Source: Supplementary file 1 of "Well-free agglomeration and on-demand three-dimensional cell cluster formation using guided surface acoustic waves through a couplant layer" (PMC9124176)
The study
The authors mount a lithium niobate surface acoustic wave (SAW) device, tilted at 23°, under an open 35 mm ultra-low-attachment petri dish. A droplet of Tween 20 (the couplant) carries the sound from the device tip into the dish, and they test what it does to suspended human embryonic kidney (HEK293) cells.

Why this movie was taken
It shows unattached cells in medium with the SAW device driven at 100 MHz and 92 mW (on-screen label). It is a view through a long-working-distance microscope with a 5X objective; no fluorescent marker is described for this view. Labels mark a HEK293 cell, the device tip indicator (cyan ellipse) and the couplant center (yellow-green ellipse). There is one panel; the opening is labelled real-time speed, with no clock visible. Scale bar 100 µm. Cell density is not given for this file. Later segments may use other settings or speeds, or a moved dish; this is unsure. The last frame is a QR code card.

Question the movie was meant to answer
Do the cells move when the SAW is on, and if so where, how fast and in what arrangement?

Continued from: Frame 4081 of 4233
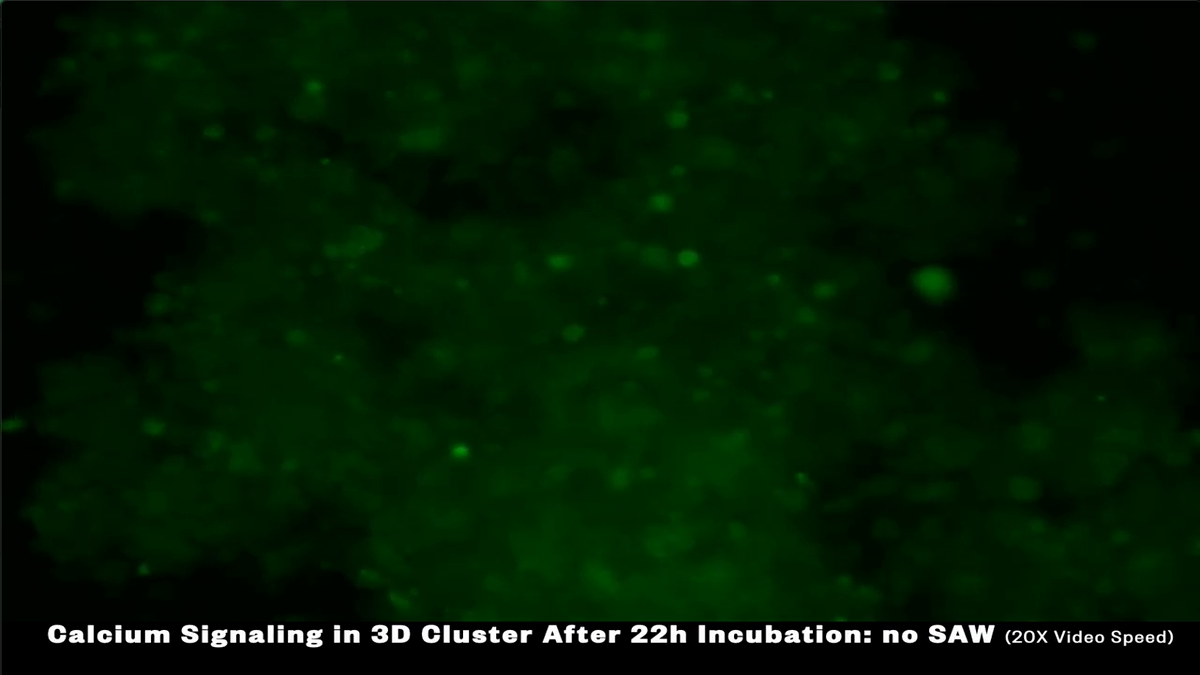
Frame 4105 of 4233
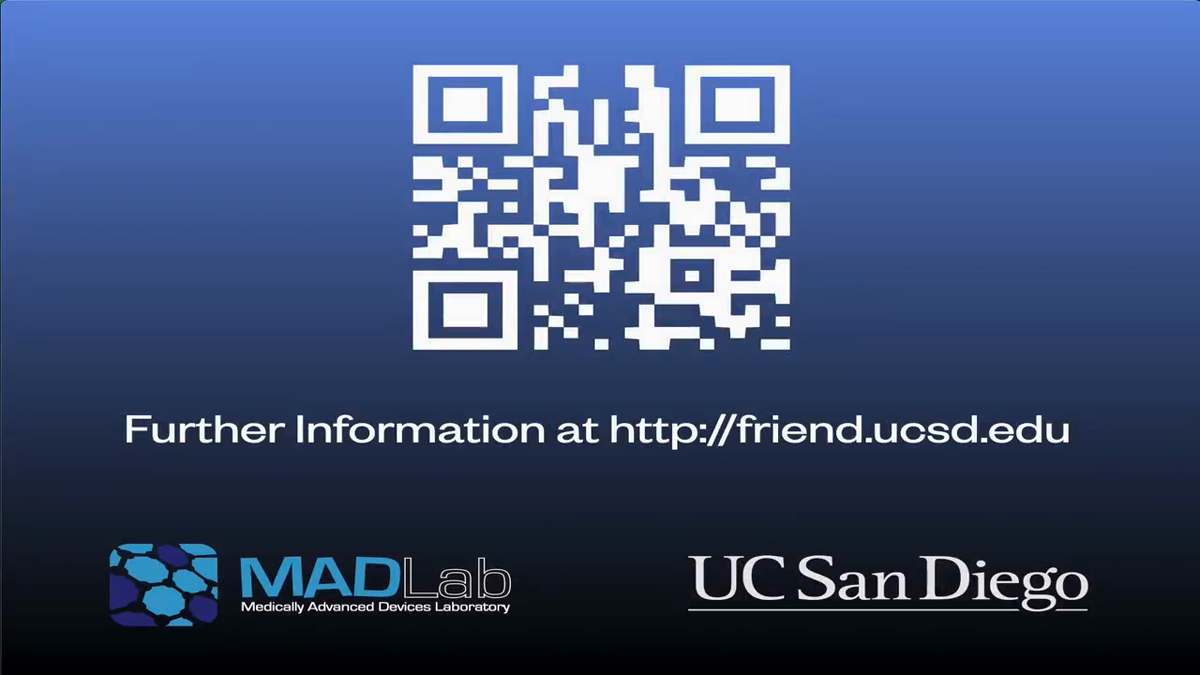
The HEK293 cluster shows no further separate calcium event before the recording ends. Its bright cells keep their positions and dim together with the cluster body and the title, so this is an editing fade rather than calcium being pumped out of the cytosol. A closing card replaces the cells, and nothing more can be read about them.

Taken together, the movie supports the view that sound moves these unattached cells: they converge at tens of µm/s, gather into a branched aggregate, slip partway back toward the source after the dish is displaced, and fold within seconds in the segment labelled with higher power. Streaming drag is the most likely cause, though no tracer or sound-off control shown here separates it from radiation force. The calcium segment adds one probably spontaneous, locally spreading wave at 22 h, replayed several times. That wave suggests that cells in the cluster can signal to one another. Without a sound-on comparison or a known link to the folded aggregate, it cannot show whether SAW exposure altered signalling or produced lasting adhesion.

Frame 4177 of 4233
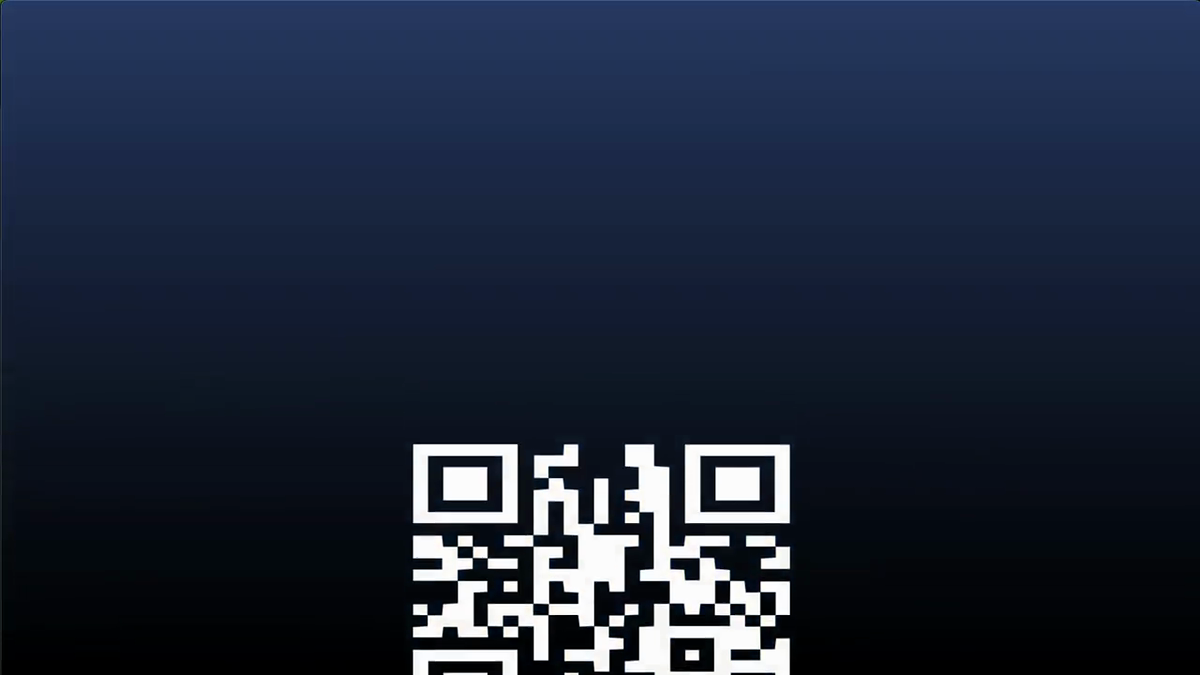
The HEK293 cells are no longer in view: only the closing card is shown, and it slides away and dims, so nothing here reports on their movement, adhesion or calcium. My reading of the system therefore rests on the earlier segments and does not change.

What stays open is what held the gathered cells together. Inflow and packing could account for the aggregate while the sound was on, and no segment identified as the same aggregate after the sound stopped shows whether cadherin bonds had taken over. Switching the sound off and watching whether that aggregate loosened or kept its shape would help separate these. Likewise, the single local calcium event in the "No SAW" cluster could serve as a baseline, but linking sound to signalling would need matched recordings of exposed and unexposed cells.

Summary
HEK293 cells cannot swim, and a low-attachment floor gives their integrins little grip, so fluid can carry them. Times assume 30 frames per second. At 92 mW, dispersed cells and small clumps (frame 249, 8 s; a held frame at first) converged on a band near the sound source by frame 745 (25 s). Movement began about two seconds after a dark patch appeared at the tip (frame 337). They formed a chain by frame 1241 (41 s) and a branched aggregate by frame 2281 (76 s). Acoustic streaming is the likely cause.

The translation segment replays the last two seconds or so, then shows the aggregate riding bodily with the displaced dish (around frames 2549–2673). Inflow lapsed for four to five seconds, then resumed, and the aggregate slipped partway back toward the couplant center by frame 3321 (111 s). At 350 mW it folded into a dense clump, mostly within about a second (frames 3529–3561), too fast for actomyosin compaction. Packing, inflow and early cadherin contacts could all have held it together. A later "No SAW" cluster at 22 h showed one locally spreading calcium wave, in a recording of about 37 s replayed several times (frames 3809–4081, 20X speed). The closing cards carry no cell evidence, and unrecorded time separates some segments.

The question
Partly answered. In segments labelled SAW-on, the cells clearly moved. They converged from several directions on a band running from the tip indicator past the couplant center (frames 249–1241), typically at 25–50 µm/s. They formed a chain, then a branched, unrounded aggregate (frame 2281). After the dish moved, the aggregate slid back at about 10–15 µm/s (frames 2817–3137). At 350 mW cells moved at up to roughly 300–350 µm/s and became a compact clump offset from the marked center (frame 3785). Speeds depend on the assumed frame rate and could be about 1.6-fold higher if the 560 µm label, rather than the bar, is right. With no marked switch-on or matched sound-off control, the movie does not isolate the sound as cause or separate streaming from radiation force.

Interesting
1. The aggregate bent and folded with few pieces left behind (frames 3353–3785). Early cell-cell adhesion might make it a flexible sheet; low to moderate confidence, because converging flow alone could do this. Repeat with calcium chelation or N-cadherin blocking, and switch the sound off afterward.

2. In the 22 h cluster, brightening spread from one group of cells to others some 80 µm away at very roughly 5–10 µm/s, each region recovering within about 15 s (first pass, frames 3817–3849). Cells may pass the signal on; good confidence in a real spreading transient, moderate in coupling, low in its route, because gap-junction and ATP-mediated waves can both travel near this speed [PMC12153901]. Only one event was recorded. Test with longer single-cell imaging, gap-junction or P2Y blockers, and matched SAW-exposed and unexposed clusters.

3. A dark patch, barely present at frame 249, darkened abruptly at frame 337 and widened again at frames 1041–1105 under the SAW-on label, travelled with the dish, and stayed when the cells left (frame 3785). It might be altered plastic or couplant residue; if heating caused it, nearby cells could be heat-stressed and convection could add to the flow. Low confidence. Test with a cell-free dish, thermometry, and viability and HSP70 assays against heat-matched controls.

